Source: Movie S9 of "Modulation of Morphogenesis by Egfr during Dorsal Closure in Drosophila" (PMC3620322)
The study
During dorsal closure of the fly embryo, two epidermal sheets meet over a dorsal hole covered by an extra-embryonic epithelium, the amnioserosa. The authors lower or raise signalling by the receptor Egfr in the epidermis, the amnioserosa or the whole embryo, and examine tissue shape, gene expression and cell death.

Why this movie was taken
It shows a living stage 15 embryo in which Egfr levels are raised in the amnioserosa. Two amnioserosa drivers together (Gal4 NP3312 + Gal4 NP5328) express Egfr-EGFP, a biologically active tagged receptor, and GFP-NLS, which marks nuclei. Both appear in the same greyscale channel, so brightness alone does not separate them. It is a single-panel confocal time-lapse of 25 frames. Movie S8 is another embryo of the same genotype; Movie S7 is the comparison embryo expressing only GFP. Frame interval, scale and orientation are not printed in the frames shown or given in the caption; the paper does not identify the scattered signal outside the main tissue.

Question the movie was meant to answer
How do the shape and the cells of the amnioserosa change over time when Egfr levels are raised in this tissue?

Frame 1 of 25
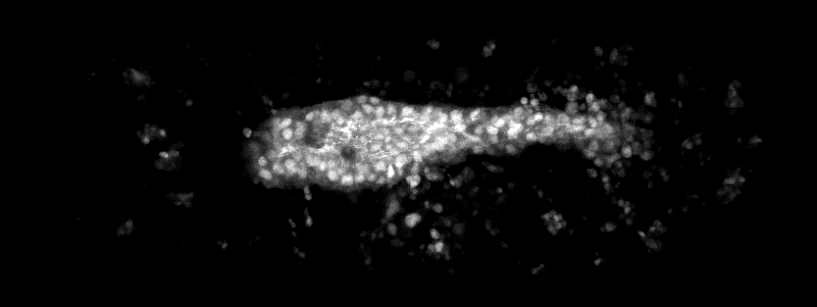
The amnioserosa is a single sheet of cells that spans the dorsal hole between two epidermal flanks, which are unlabelled and dark here, so their edges cannot be seen. In normal closure, its cells pulse and constrict apically, and about a tenth drop out of the sheet and die [PMC12402285]. Their pull works with the actin cable at the epidermal edge and zippering at the two ends of the hole, and the tissue is finally internalised and dies. In the fly eye, Egfr signalling through Ras promotes survival by restraining the death gene *hid* [PMC2773777]. Extra Egfr might therefore keep cells alive in the sheet, or disturb how they contract and adhere. The movie can show shape and cell loss, but not signalling itself.

The amnioserosa has an uneven outline: one end is broad and blunt, while the other narrows into a long tail that frays into scattered cells or fragments. In the GFP-only embryo of Movie S7 it is a smooth eye shape that shrinks to a slim, tapered strip. Rounded bodies, mostly nuclei marked by GFP-NLS, are densely packed. Bright streaks along the tissue's length are probably crowded or folded membranes rich in Egfr-EGFP. Two dim patches in the broad end could be gaps or dips out of focus. Labelled bodies outside the sheet could be extruded cells, haemocytes with engulfed debris, or driver activity elsewhere; similar bodies and clusters in Movie S7 show that raised Egfr is not needed for them.

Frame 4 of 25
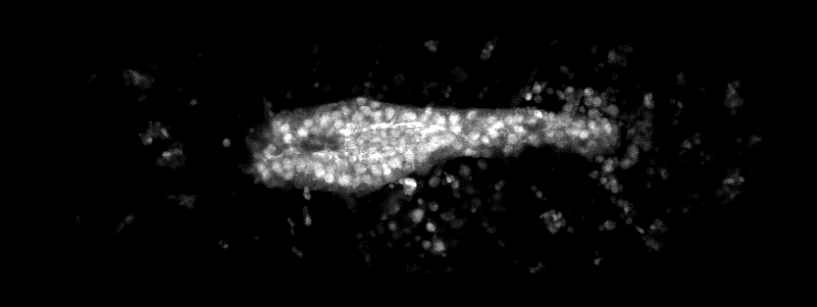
The amnioserosa is reorganising within its outline more than it is narrowing: the broad end keeps nearly its full width while the two dim patches draw together and merge into one hollow, stretched along the tissue's length. Nuclei around it stay in place, which suits a dip or fold deepening in the sheet better than a tear, though a single projection of this kind cannot exclude a gap. The Egfr-EGFP-rich streaks also become longer and more continuous, flanking a central strip of smaller, dimmer nuclei. Probably the crowded sheet is buckling inward, stacking membrane along the fold edges.

At the tail, the frayed end resolves into a blunt, clear-edged tip, with labelled bodies left loose beyond it. Either the coherent tissue is pulling away from cells it has shed, or advancing epidermis separates the two. A bright rounded body beside the flank persists outside the smoothing margin and could be an extruded cell, but its exit was not seen.

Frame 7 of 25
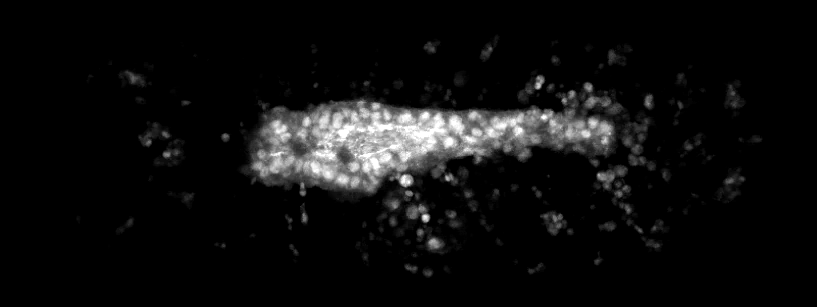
The middle of the broad end is being drawn into a denser, more membrane-rich band, while the flanking cells keep their nuclei and the tissue hardly narrows. Small nuclei fade from the central strip and fine lengthwise Egfr-EGFP-rich strands replace them. A lower streak sharpens and slants toward the upper one, enclosing a tapering wedge. Probably the central cells are constricting or folding inward, stacking membrane as their nuclei sink, though nuclei could also be hidden by the brighter membrane.

The single hollow I described at frame 4 did not last: it resolves into two separate pits, and the inner one becomes rounder and better defined. Changing dips suit local buckling better than a spreading tear, but depth remains unknown.

One flank retracts unevenly, leaving a step in the margin beside the bright body. That body has become smoothly round, as a dying cell or a haemocyte with engulfed cargo might; its origin is still unseen.

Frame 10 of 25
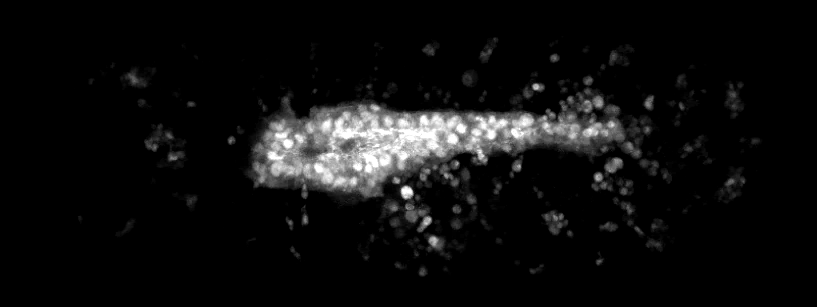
The amnioserosa's margin is now being deformed unevenly while its centre keeps folding. On one flank of the broad end, a notch opens and the tissue beside it is drawn into a spike that lengthens and then persists. Probably the sheet is still anchored at the spike tip while the margin next to it retracts or is covered by unlabelled epidermis, though an active protrusion is also possible. The broad end as a whole barely narrows, so this is local strain rather than even closure.

Inside, the two Egfr-EGFP-rich streaks converge and the wedge between them thins. The inner pit becomes smaller and shallower, while the outer one flattens along the tissue's length. A pit that partly fills again argues further for folding over a spreading tear.

The tail thins slightly and its edges straighten. The bright round body moves away from the margin while nearby bodies shift less, which suits a motile haemocyte somewhat better, but does not exclude a shed cell.

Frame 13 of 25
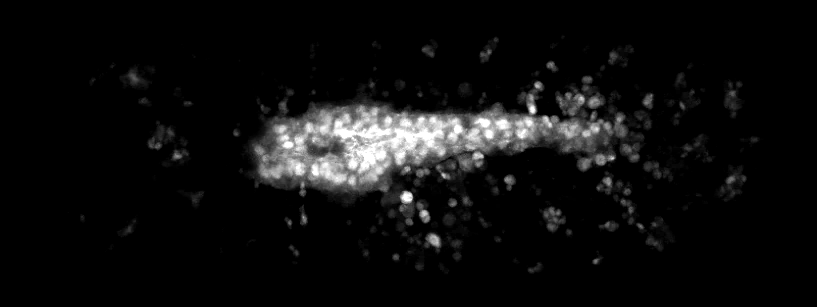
The amnioserosa releases the local strain seen at its margin, while its interior keeps buckling. The spike breaks free early: its outer part stays behind as a dim labelled body, and the notch beside it becomes shallower. That fits a tethered cell or strand losing its hold better than an active protrusion, though epidermis covering its base could look similar. The broad end becomes rounder but hardly narrows. The tail, in contrast, pinches: a waist about a quarter narrower than at frame 10 appears partway along it, by local contraction or by epidermis pressing in.

The inner pit reopens and shifts toward the outer one, which sharpens into a crescent; by the end only a thin labelled bridge separates them. This reversal shows that the shallowing at frame 10 was temporary. Fluctuating folds still fit, but such dark, sharp edges make a real gap harder to dismiss. Beyond the pits, the Egfr-EGFP-rich streaks blend into a bright, crumpled midline, probably stacked membrane.

Bright bodies change position quickly beside the tail and others gather along its opposite edge, as haemocytes might, though shed cells are possible. The large round body now barely moves, weakening my case for motility.

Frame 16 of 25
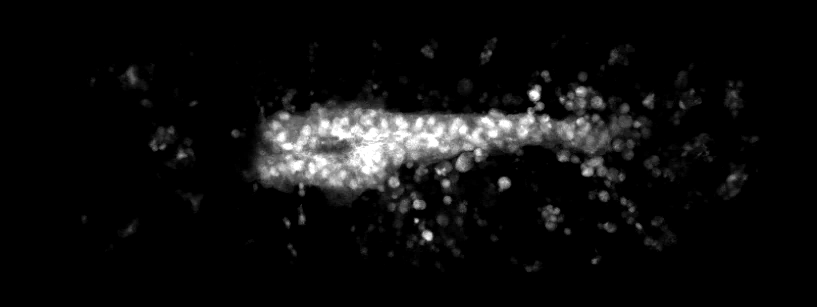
The amnioserosa keeps folding rather than closing evenly: the thin bridge between the two pits disappears and they become one lengthwise slit, with bright, crumpled Egfr-EGFP-rich material gathered at its tailward end. Nuclei still line both sides and the broad end barely narrows. An inward furrow would explain this, but so would a lengthwise gap, and depth remains unresolved. On one flank the broad end's edge turns hazy, as if marginal cells were leaving focus or going under epidermis.

The tail's waist persists, and the part beyond it dims by about a quarter while its tip breaks up into rounded bodies. The cells there may be sinking, dispersing or losing label; the near part of the tail stays bright, so this is not a general fading.

Along one flank, a dark cleft sharpens and a large, pale body pressed against the sheet becomes a smooth ovoid. It could be an amnioserosa cell losing its attachments and rounding up, or a haemocyte lying alongside. A neighbour holds irregular bright inclusions, as a phagocyte or a fragmenting cell might.

The round body I last described as barely moving now travels back toward the margin and dims, so motility is again plausible. Another body elongates, then rounds up, also fitting a haemocyte, though overlapping bodies could look similar.

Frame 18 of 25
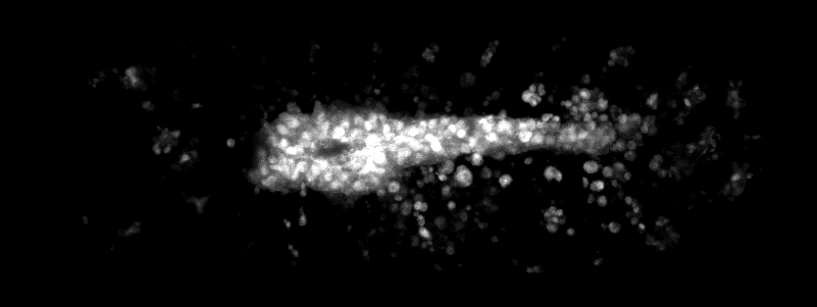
The amnioserosa is parting from the bodies beside it faster than it is closing. The ovoid I described pressed against its flank moves outward, first joined by a thin curved strand and then separate, with a mottled interior. That strand could be the last attachment of an amnioserosa cell leaving the sheet, or the trailing process of a haemocyte; the movie does not decide. A two-lobed body beside the tail also moves off, and on the opposite side several bodies gather into a lobed clump that loses contact with the margin. Clumping suits phagocytes loaded with debris, though aggregating shed cells could look alike.

The tail's waist looks wider again, but its signal there is dimmer and small rounded bodies overlap its edge. The widening may therefore come from neighbours lying against the tail as much as from its own cells pulling together. Beyond the waist the tail stays clearly dimmer than before it. The lengthwise slit shortens modestly, with bright, crumpled Egfr-EGFP-rich material still at its tailward end, but the broad end stays nearly as wide and crowded with nuclei: extensive cell loss there is not evident.

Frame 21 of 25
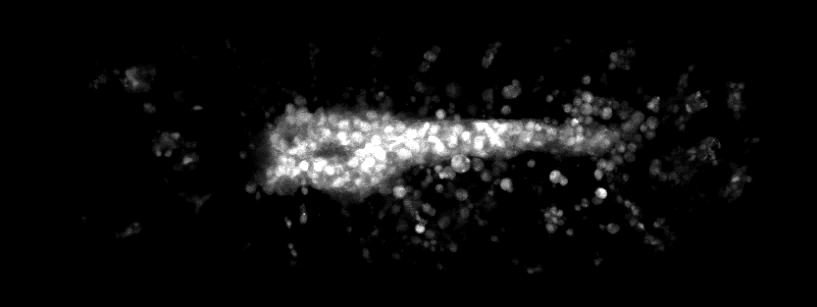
The amnioserosa's margin is regaining contact with a body that had moved away. The mottled ovoid turns back, stretches along the flank, then rounds up against the sheet with small bright spots inside. Such a return favours a haemocyte carrying labelled debris over a cell simply shed from the sheet; in other embryos, macrophages have concentrated a fluorescent label from cleared corpses by stage 15 [PMC7262594]. A loose cell pushed back by tissue movement remains possible. On the opposite side, the lobed clump drifts further off, becomes more compact and dims, as a phagocyte or an aggregate of shed cells might. Beside the tail, one small body turns sharply bright as it moves: condensation in a dying cell would do this, but so would a shift into focus.

Within the sheet, the slit pales and breaks up, then partly re-forms by the end, never as dark as at frame 18. The crumpled midline beside it gives way to distinct nuclei, so the fold has probably relaxed a little. A second dim patch appears near the blunt edge. In the tail, the waist pinches again, and rounded signals before it line up into oblique bars, perhaps crowded nuclei or new folds. The tip remains frayed into loose bodies, yet the broad end barely narrows.

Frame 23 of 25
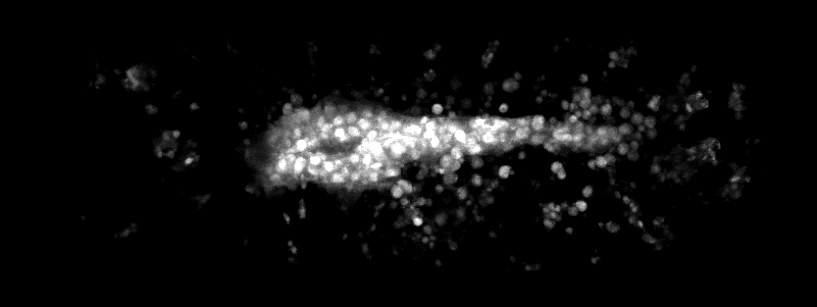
The amnioserosa is opening its central slit further while its tail begins to divide into two domains. The slit lengthens and widens into a sharp oval with nuclei along both sides, but it is no darker than at frame 21, so there is no sign that it has become deeper. Its changing size favours a shifting furrow, without excluding a gap. The dim patch near the blunt edge fades, and that edge becomes more tapered and hazy, perhaps because marginal cells are sinking out of focus or under epidermis.

A dim band appears across the tail at its existing waist, setting the bright near part apart from a narrower far part that fades toward the tip. Uneven contraction, or epidermis pressing in there, could cause this. The oblique bars break up, arguing for shifting nuclei rather than stable folds.

The mottled ovoid overlaps the margin, then loses its smooth outline among several rounded bodies. A haemocyte changing shape, a fragmenting cell or simple overlap could explain this. The suddenly bright body beside the tail dims and travels toward a nearby cluster, which weakens my case for condensation and suits a motile haemocyte better.

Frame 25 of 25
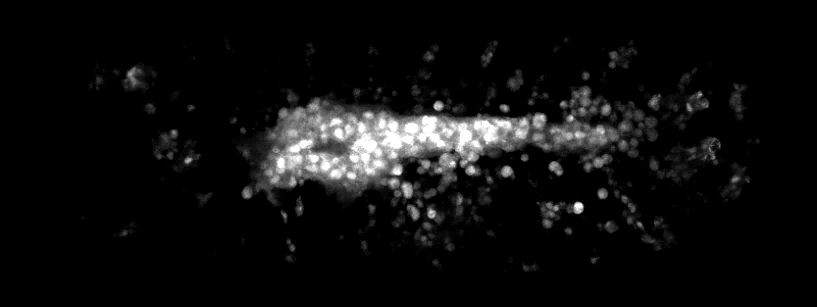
The amnioserosa ends the recording as a broad, uneven sheet full of nuclei rather than a slim, tapered strip. Whether the epidermis has met above it cannot be told, because the epidermis is unlabelled. The slit shortens slightly but stays about as large and dark, and a row of bright nuclei separates it from the hazy blunt edge. It is therefore an enclosed dip or gap, not a cleft dividing the sheet. The waist, the dim band across it and the dimmer far end persist, so that constriction is more than a brief fluctuation.

At the step between broad end and tail, the sheet's edge is briefly outlined by a dark cleft, while rounded bodies crowd beside it. Two become elongated farther out, as haemocytes might, but shed cells could be pushed and deformed similarly. Another round body brightens at the blunt end's corner; its exit from the sheet is not seen. The bright body near the tail-side cluster intensifies again without clearly shrinking, so focus or changing cargo could explain it as well as condensation.

Across the movie, the sheet's widest part loses only about 10-20% of its width, while the shoulder leading into the tail loses about a third. The GFP-only amnioserosa of Movie S7 narrows to about a third of its starting width, which suits impaired narrowing here, although that recording is longer in frames and starts from a wider sheet.

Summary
The amnioserosa spans the dorsal hole. In normal closure its cells constrict, some drop out, and the tissue is internalised as the epidermal edges advance. Here a sheet expressing Egfr-EGFP and GFP-NLS starts with a broad blunt end and a long tail (frame 1), and reshapes internally more than it narrows. By frame 7, Egfr-EGFP-rich streaks, probably folded membrane, run along its middle beside two pits. A marginal spike forms by frame 10 and breaks free by frame 13. The pits join into one slit by frame 16, which pales and nearly breaks up around frame 20, then enlarges again by 23 and persists to 25. A changing furrow fits, but a gap is not excluded. The streaks give way to distinct nuclei from frame 21. The tail gains a waist by frame 13, its far end dims by frame 16, and a dim band crosses the waist at frames 23-25. Rounded bodies move around the flanks throughout; some behave like haemocytes, and none is clearly seen leaving the sheet. The epidermis is unlabelled, so whether the hole has closed over is unknown.

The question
The movie answers this partly. With raised Egfr, the amnioserosa keeps an uneven outline. From frame 1 to 25 its widest part loses only about 10-20% of its width and its shoulder about a third, while the tail narrows modestly and its far end dims. Its interior goes from streaked and pitted (frames 1 and 7) to a slit beside bright, crumpled material (16), then to crowded nuclei around a fluctuating slit (21, 25). Extensive loss of nuclei is not evident, but neither survival nor death was measured. In the GFP-only embryo (Movie S7), a smooth sheet narrows to about a third of its width and becomes a slim, tapered strip; a second Egfr-EGFP embryo (Movie S8) stays broad and blunt, with a similar pit and streaks. Failure to narrow therefore fits raised Egfr. Frame intervals are not given and the recordings start at different widths, so speeds cannot be compared. Cell outlines, depth and the epidermal edge are not resolved, so weak constriction and reduced cell loss cannot be told apart as causes.

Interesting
First, the slit repeatedly shrinks and enlarges (frames 16-25). It could be a furrow from cells constricting or sinking, or an opening between them. I favour a dip or furrow, with moderate confidence. A dark patch also comes and goes in the GFP-only sheet, so a dip alone need not reflect raised Egfr. Optical sections with a separate membrane marker would decide; a myosin reporter would show whether contraction drives it.

Second, mobile bodies gather mainly along one flank and around the tail. A mottled ovoid moves off at frame 18 and is back against the sheet by 21, so some are probably haemocytes carrying labelled debris, though shed cells remain plausible. Similar scattered bodies in Movie S7 show that raised Egfr is not required for them. Confidence is low to moderate. A haemocyte marker, a caspase reporter and tracking from the sheet would separate these.

Third, several clusters far from the sheet stay almost fixed from frame 1 to 25, unlike the mobile bodies, and at least one brightens. In Movie S7 comparable clusters and rows repeat at regular intervals along the flank, which points to cells where a driver is active. Egfr is then probably raised outside the amnioserosa too, so effects on the sheet may not all arise within it. Confidence in two populations is moderate to high, in their identity low. Each driver could be imaged alone with nuclear GFP and tissue markers.

